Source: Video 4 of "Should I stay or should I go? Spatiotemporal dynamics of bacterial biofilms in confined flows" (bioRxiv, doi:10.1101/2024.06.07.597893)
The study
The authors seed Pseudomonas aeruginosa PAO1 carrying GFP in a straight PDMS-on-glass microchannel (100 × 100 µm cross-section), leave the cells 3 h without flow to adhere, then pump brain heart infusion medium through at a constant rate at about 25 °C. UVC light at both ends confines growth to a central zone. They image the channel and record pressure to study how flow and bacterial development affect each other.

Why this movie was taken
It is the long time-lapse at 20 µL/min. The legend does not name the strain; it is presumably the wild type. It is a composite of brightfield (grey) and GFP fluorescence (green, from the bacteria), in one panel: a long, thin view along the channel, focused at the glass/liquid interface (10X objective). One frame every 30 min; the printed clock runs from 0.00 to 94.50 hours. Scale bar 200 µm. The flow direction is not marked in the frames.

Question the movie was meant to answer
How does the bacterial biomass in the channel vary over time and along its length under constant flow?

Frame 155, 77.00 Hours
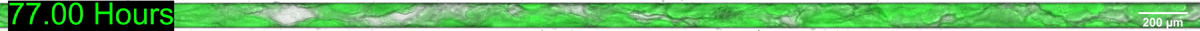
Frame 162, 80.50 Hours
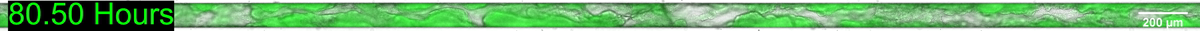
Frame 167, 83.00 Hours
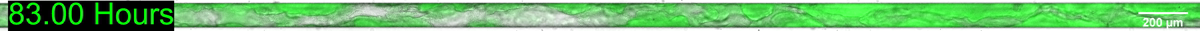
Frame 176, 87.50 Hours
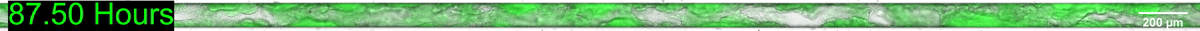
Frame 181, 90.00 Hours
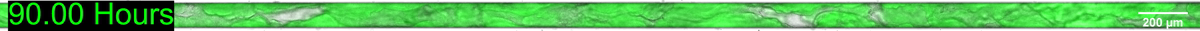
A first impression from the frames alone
Biofilm far apart along the channel fails within one half-hour interval, although other losses stay local. Frames show GFP and dense brightfield texture dropping together along most of the length at 74 h and 90.5 h. Notes give losses of about 55% and 66%. At 80.5 h, in contrast, only the far half failed. Constant flow passes through all constrictions in series, so each one's shear depends on its own local opening, and independent stretches need not fail together. Inference: something couples the stretches, such as a pressure surge from stored elastic energy (soft PDMS or tubing), scouring fragments, or similar thresholds after a shared regrowth start. The result looks like avalanches of mixed size rather than a clock.

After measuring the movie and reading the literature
Long stretches of biofilm break away together
In one narrow channel, bacterial film far apart was lost within the same half hour more often than independent losses would give, a pattern the authors already show, and in all 15 large losses the soft channel walls, bulged beforehand, sprang back.

What could not be tested comes first: this is one channel, imaged every 30 min, with no flow or pressure record, so neither order nor cause of failures can be read from it.

Pseudomonas aeruginosa in this channel sheds and regrows repeatedly from about 40 h. GFP falls 56% to 74 h and 69% to 90.5 h, and brightfield darkness falls with it. Of twenty 192 µm stretches, 18 and 20 lose more than 30%, whereas 66 of 110 intervals have no such loss. The counterexample at 80.5 h is smaller than described: three stretches at the right end.

Joint losses exceed chance. Variance in the number of failing stretches is 16.5, against 1.9 for shuffled sites, 6.0 for moving 1 mm blocks and 7.5 when each stretch fails according to its own and the channel's fullness. Without the two largest events it is 11.4 against 4.7 and 3.9. Shared fullness explains a good part but not all, and the fullness model can itself produce 19-20 failures in one interval, so the largest event alone proves nothing.

The walls offer a clue. In 15 of 15 large-loss intervals the channel narrows suddenly, against 1-3 of 66 quiet ones; unchanged stretches narrow too in 13 of 13 events; and beforehand the bulge is larger at the right in 15 of 15. At 90.5 h the recoil is about 5 µm. This is what pressure in a soft channel would do, with flow from right to left as drawn in the paper. That the film was pressure-loaded is therefore well supported; that its release broke the other stretches is not. Against a simple threshold, only 7 of the 15 widest frames precede a large loss and 4 precede none, and width hardly predicts loss size beyond GFP. Scouring and similar thresholds remain open.

The source preprint already says that large pressure drops accompany detachment over almost the entire channel among events of many sizes, blames pressure build-up and compares with avalanches. Its kymographs show it at three flow rates, and Figs 3, 7, S11 and S12 plot the drops. The observation is confirmed but published. The premise that series constrictions should fail independently is too strict, since the authors argue that pressure stress dominates when clogged.

Left as new are the synchrony test and the wall recoil, from one channel. Second-scale imaging with flow recorded, in glass and PDMS, would separate a surge from shared loading, and show whether flow stays constant where the 20 µL/min resistance trace is flat-topped.

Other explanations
1. Similar fill after a common regrowth, thresholds independent. For: conditioning on fill raises null variance from 1.9 to 7.5; pre-event GFP is highest of 110 before 90.5 h and 7th before 74 h. Against: observed 16.5; with the two biggest events out 11.4 v. 3.9; GFP only 50th before 52 h. My fill model is simple, so a better one could explain more. 25% as sufficient, large as contributor.
2. Scouring by fragments. For: pieces must pass downstream film. Against: at 80.5 h loss at the presumed upstream end left most of the rest growing (1 event). Not testable at 30 min. 25% as contributor.
3. One long plug sliding out. For: neighbour correlation 0.79 at 192 µm. Against: still 0.43 at 3.6 mm (0.24 without major events), and 1 mm blocks do not suffice. 15%.
4. Apparatus: bubble, flow stop, or pressure limit. For: S13b resistance has flat tops near 103, and S19 shows Rmax close to 1/Q from 0.2 to 20 µL/min. Against: at 200 µL/min Rmax/R0 of about 20 implies about 2 bar by my calculation, above one common limit. Not excluded; 15-20% as trigger.
5. Imaging artefact: rejected, <3%.

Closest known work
Source preprint 10.1101/2024.06.07.597893 (opened): same system, same near-full-length sloughing with local events, same pressure explanation. Left as new: the synchrony test and the wall recoil. PMC10673418 (opened, passages only): pressure widens 100 µm PDMS channels, modulus about 2 MPa; no bacteria. PMC6274506 (search listing only): PDMS bulging around obstacles, no biofilm in the abstract. PMC13669389 (search listing only): agent-based sloughing model for P. aeruginosa. Kurz et al. 2022 and Stewart and Fogler 2002 are known here only through the source's discussion; searches did not retrieve them.

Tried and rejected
GFP artefact, repeats, saturation, exposure: rejected. Optical widening from dark film: rejected because unchanged bins recoil (13/13) and thresholds agree, though the dark-line-minimum measure is weak (rho 0.43; at 74 h 21.95 to 21.82, at 90.5 h 22.21 to 21.93, while at 52 and 62.5 h it rises slightly). Width at matched GFP, early v. late Stage II, hardly differs (24.90 v. 24.96 px). Half-height width fell in Stage I as film darkened the wall (25.24 to 24.85 px), so absolute width is not calibrated; only sudden changes are used. Width as threshold or predictor: failed (7/15, partial rho 0.08). Lagged correlation between sites 0 to -0.12, so no slow front. Single pressure ceiling for all flow rates: not supported at 200 µL/min.

